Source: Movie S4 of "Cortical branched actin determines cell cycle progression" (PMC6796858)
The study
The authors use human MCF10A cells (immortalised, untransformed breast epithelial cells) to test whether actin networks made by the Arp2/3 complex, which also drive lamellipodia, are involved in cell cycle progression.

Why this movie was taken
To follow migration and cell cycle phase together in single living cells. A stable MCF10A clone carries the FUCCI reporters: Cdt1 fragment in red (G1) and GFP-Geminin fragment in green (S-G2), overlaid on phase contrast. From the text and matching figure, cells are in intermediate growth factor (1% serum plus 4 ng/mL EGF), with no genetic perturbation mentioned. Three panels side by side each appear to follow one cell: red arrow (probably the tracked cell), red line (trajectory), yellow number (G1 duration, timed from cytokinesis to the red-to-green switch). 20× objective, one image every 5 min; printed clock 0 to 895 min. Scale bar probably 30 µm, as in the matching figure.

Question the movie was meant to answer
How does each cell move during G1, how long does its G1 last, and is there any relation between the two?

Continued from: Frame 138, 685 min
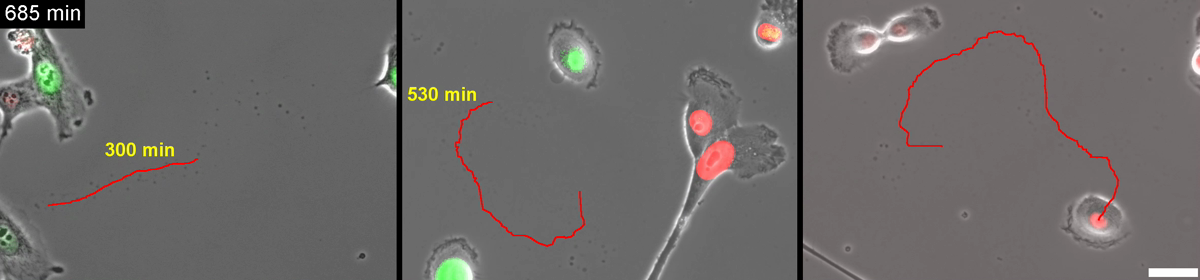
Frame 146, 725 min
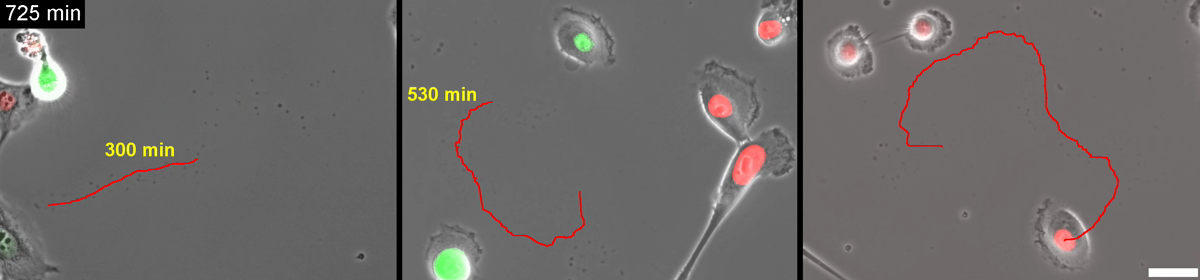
A Geminin-positive cell in the left panel enters mitosis. It is spread with nuclear Geminin until about 705 min, narrows to a spindle by 710 as Geminin appears throughout its body, then rounds into a teardrop by 715. This sequence fits nuclear envelope breakdown and mitotic de-adhesion. A darker band crosses the Geminin-filled body at 715–725, probably the chromosomes aligning and excluding the reporter, although no DNA marker confirms it. The cell stays tethered to its neighbours.

In the right panel, the new daughters separate as the marked cells did. Opposing lamellipodia stretch their waist into a thread by 710, roughly 65 minutes after cleavage; both bodies round and nuclear Cdt1 strengthens, marking early G1.

The middle G1 pair loosens while still advancing. Their broad contact narrows to a strained neck, and the nuclei shift about 15–20 µm, so adhesion has not locked them together.

The right daughter moves about 25 µm, curving sharply, and remains Cdt1-positive. In the middle panel, the dimmer Geminin-positive cell, the marked daughter, still covers about 12 µm, while the brighter one stays almost in place, about 4 µm.

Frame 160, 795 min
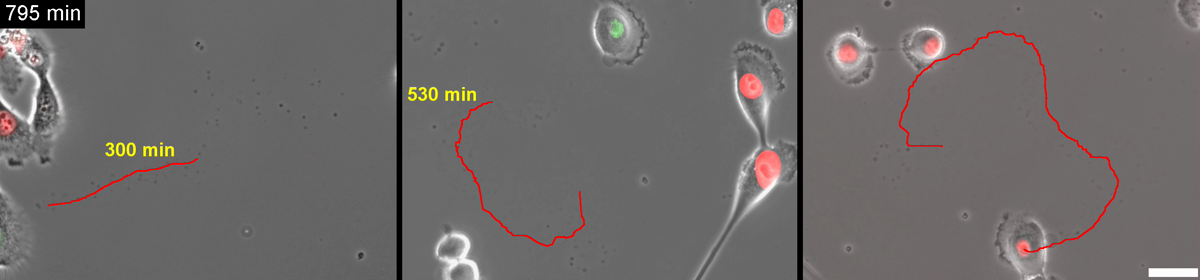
Two cells complete mitosis within about 40 minutes of each other. In the left panel, the teardrop cell stays rounded with Geminin through 750 min, elongates, and by 755 has almost lost the signal and is cleaved, across the plane where the dark band had lain. This confirms that the earlier spindle shape was de-adhesion into mitosis, gives roughly 45 min from envelope breakdown to cleavage, and fits APC/C-Cdc20 destroying Geminin at anaphase onset. Its daughters respread within about 10–35 minutes, forming elongated contacts with their neighbours.

In the middle panel, the brighter Geminin-positive cell withdraws its lamellipodium by 760 as Geminin fills the rounded body, and it is cleaved and dark by 795. It is not the marked cell but probably the neighbour that once touched it: that cell lost Cdt1 by about 155 min, then lingered at the field's edge. Its S-G2-M would then be about 11 h. The dimmer cell, the marked daughter, keeps crawling, roughly 20 µm, in S-G2.

The G1 pair pulls apart but does not break: the upper cell's nucleus moves about 20 µm behind its reorienting lamellipodium, drawing the contact into a longer, thinner neck. In the right panel, the newborn daughters strengthen nuclear Cdt1, still joined by a fading thread. The right daughter advances about 25 µm, Cdt1-positive and still in a G1 already far longer than the two scored.

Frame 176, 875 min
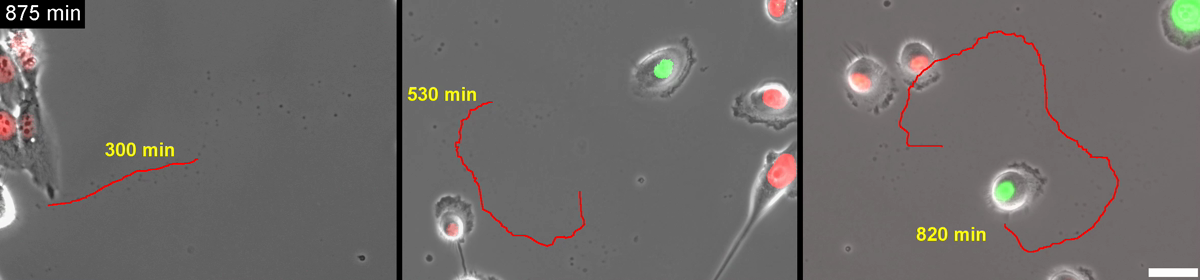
The right daughter finally crosses G1/S. Geminin appears over Cdt1 at 815 min, within a frame of the scored 820 min G1 end, as expected once APC/C is off. Cdt1 flickers but persists in the nucleus to about 850 and is gone by 855, so SCF-Skp2 removes it over at least 35–40 minutes of visible overlap. The newborn G1 neighbours turn orange and another cell brightens at 815 too, and the newborns then revert, so a display step sets the apparent onset and Geminin may have started rising earlier. The cell keeps its lamellipodium and travels about 40 µm over the interval, so the switch does not halt migration.

Across the three scored cells, longer G1 goes with a more curved path: the right daughter covered roughly 360 µm yet ended only about 60 µm from its start, at a speed no lower than the others'. Persistence therefore fits better than speed, although longer tracks have more time to turn.

In the middle panel, the G1 pair's neck breaks between 810 and 820 min. The upper cell retracts, rounds, then swings its lamellipodium toward its former partner by 850–860, suggesting the link had held its front outward. A newborn daughter spreads, gains Cdt1 and trails a thin thread by 875.

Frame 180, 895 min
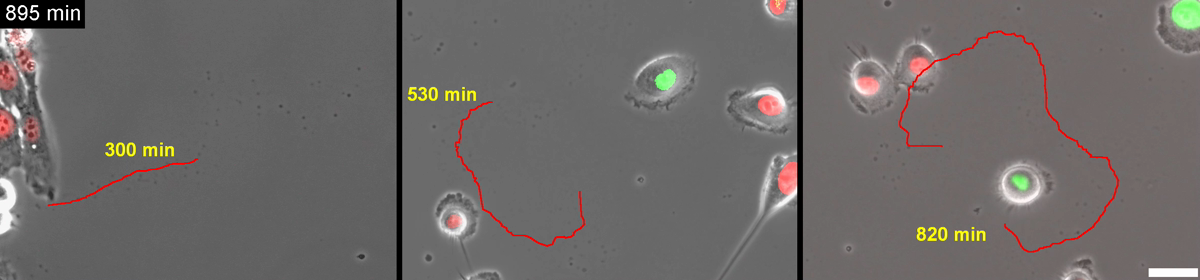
The marked right daughter, now Geminin-only in S phase, pauses and rounds. Its lamellipodium shrinks to a small crescent by 885–890 min, and the cell shifts only about 10 µm. Geminin stays nuclear so soon after the switch that this is probably a brief loss of adhesion or spreading, not mitotic rounding. Similar pauses occurred in G1 cells, so it cannot be ascribed to S phase.

In the middle panel, the newborn daughter's thread thins abruptly between 880 and 885 min. The cell rounds, then regrows a smaller lamellipodium by 895, consistent with released tension, although a faint thread persists and abscission is not shown. The G1 cell freed earlier keeps its front facing its former partner, while the probable marked daughter, in S-G2, ruffles with little net movement.

In the right panel, the two young G1 cells face each other and their lamellipodia appear to touch by 895. A rounded cell at the left panel's edge looks pinched in two by 895, probably dividing. With only three scored cells, longer G1 accompanies more winding migration, but causation remains open.

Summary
MCF10A daughters crawl with ruffling lamellipodia, known to depend on Arp2/3, while ubiquitin ligases pace their cell cycle. APC/C keeps Geminin low in G1, and Cdt1 accumulates until SCF-Skp2 removes it near S-phase entry [PMC10958192]. The marked cells start in late cytokinesis and separate by crawling apart. The left daughter becomes solitary after losing its rear process (100–110 min) and crawls almost straight. The others lose cell contacts later, the right by about 200 min and the middle by 300, and follow curved paths. Their scored G1 ends come at 300, 530 and 820 min, and Cdt1 disappears by about 340, 565 and 855, leaving Geminin. All three keep moving after the switch, so motility is not confined to G1. Neighbours also cycle: four lose Cdt1, and one of these is followed from Cdt1 loss (60–85 min) to division (645 min), about 9.5 h. In dividing cells Geminin spreads through the rounded body where it is bright enough to see, vanishes around cleavage (510, 755 and 795 min), and newborn daughters regain Cdt1. Throughout, contacts form, stretch and break, repeatedly reshaping cells and redirecting their fronts.

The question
The movie answers this partly. The trajectories and labels give G1 lengths of 300, 530 and 820 min, paths of about 100, 175 and 360 µm, and net displacements of about 95, 80 and 60 µm. Cdt1 loss ranks the cells in the same order, which matters because the visible Geminin onset in the middle and right cells coincides with display steps. Mean speeds are about 0.3, 0.3 and 0.4 µm/min, so a shorter G1 goes with straighter, not faster, migration. Longer tracks have more time to turn, however. At about 300 min, a fairer comparison, net displacement is nearly all of the left path but only about 60% of the middle and right paths, which are similarly curved although their G1 lengths differ. Three probably selected cells with different contact histories cannot establish a correlation, and nothing was perturbed to test causation or Arp2/3.

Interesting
First, the left daughter shows Geminin over Cdt1, with flicker, for well over 100 min before Cdt1 is lost. The middle and right daughters show at least 30–40 min, but display steps hide when their Geminin began, so whether the overlap truly differs is unknown. A variable delay between APC/C inactivation and Cdt1 destruction is possible; my confidence is low. Raw intensities combined with a PCNA marker of replication would test it.

Second, crossing G1/S does not require losing neighbours. Two neighbours lost Cdt1 while still in contact (60–85 min, right panel; about 60–155 min, middle panel). Two others lost it after detaching, but one already showed faint Geminin about 30 min before its link broke, and the other's former partner stayed in G1. Release of contact might still influence timing, but I see little support. Laser-cutting contacts between cells of matched G1 age would test it.

Third, contacts appear to steer fronts. A bipolar G1 cell shifted toward a new partner (465–480 min), and a freed cell swung its lamellipodium back toward its former partner (850–860 min). Adhesion may carry traction that sets polarity. I am fairly sure of the events but not of the mechanism. Traction microscopy with E-cadherin blockade would test it.

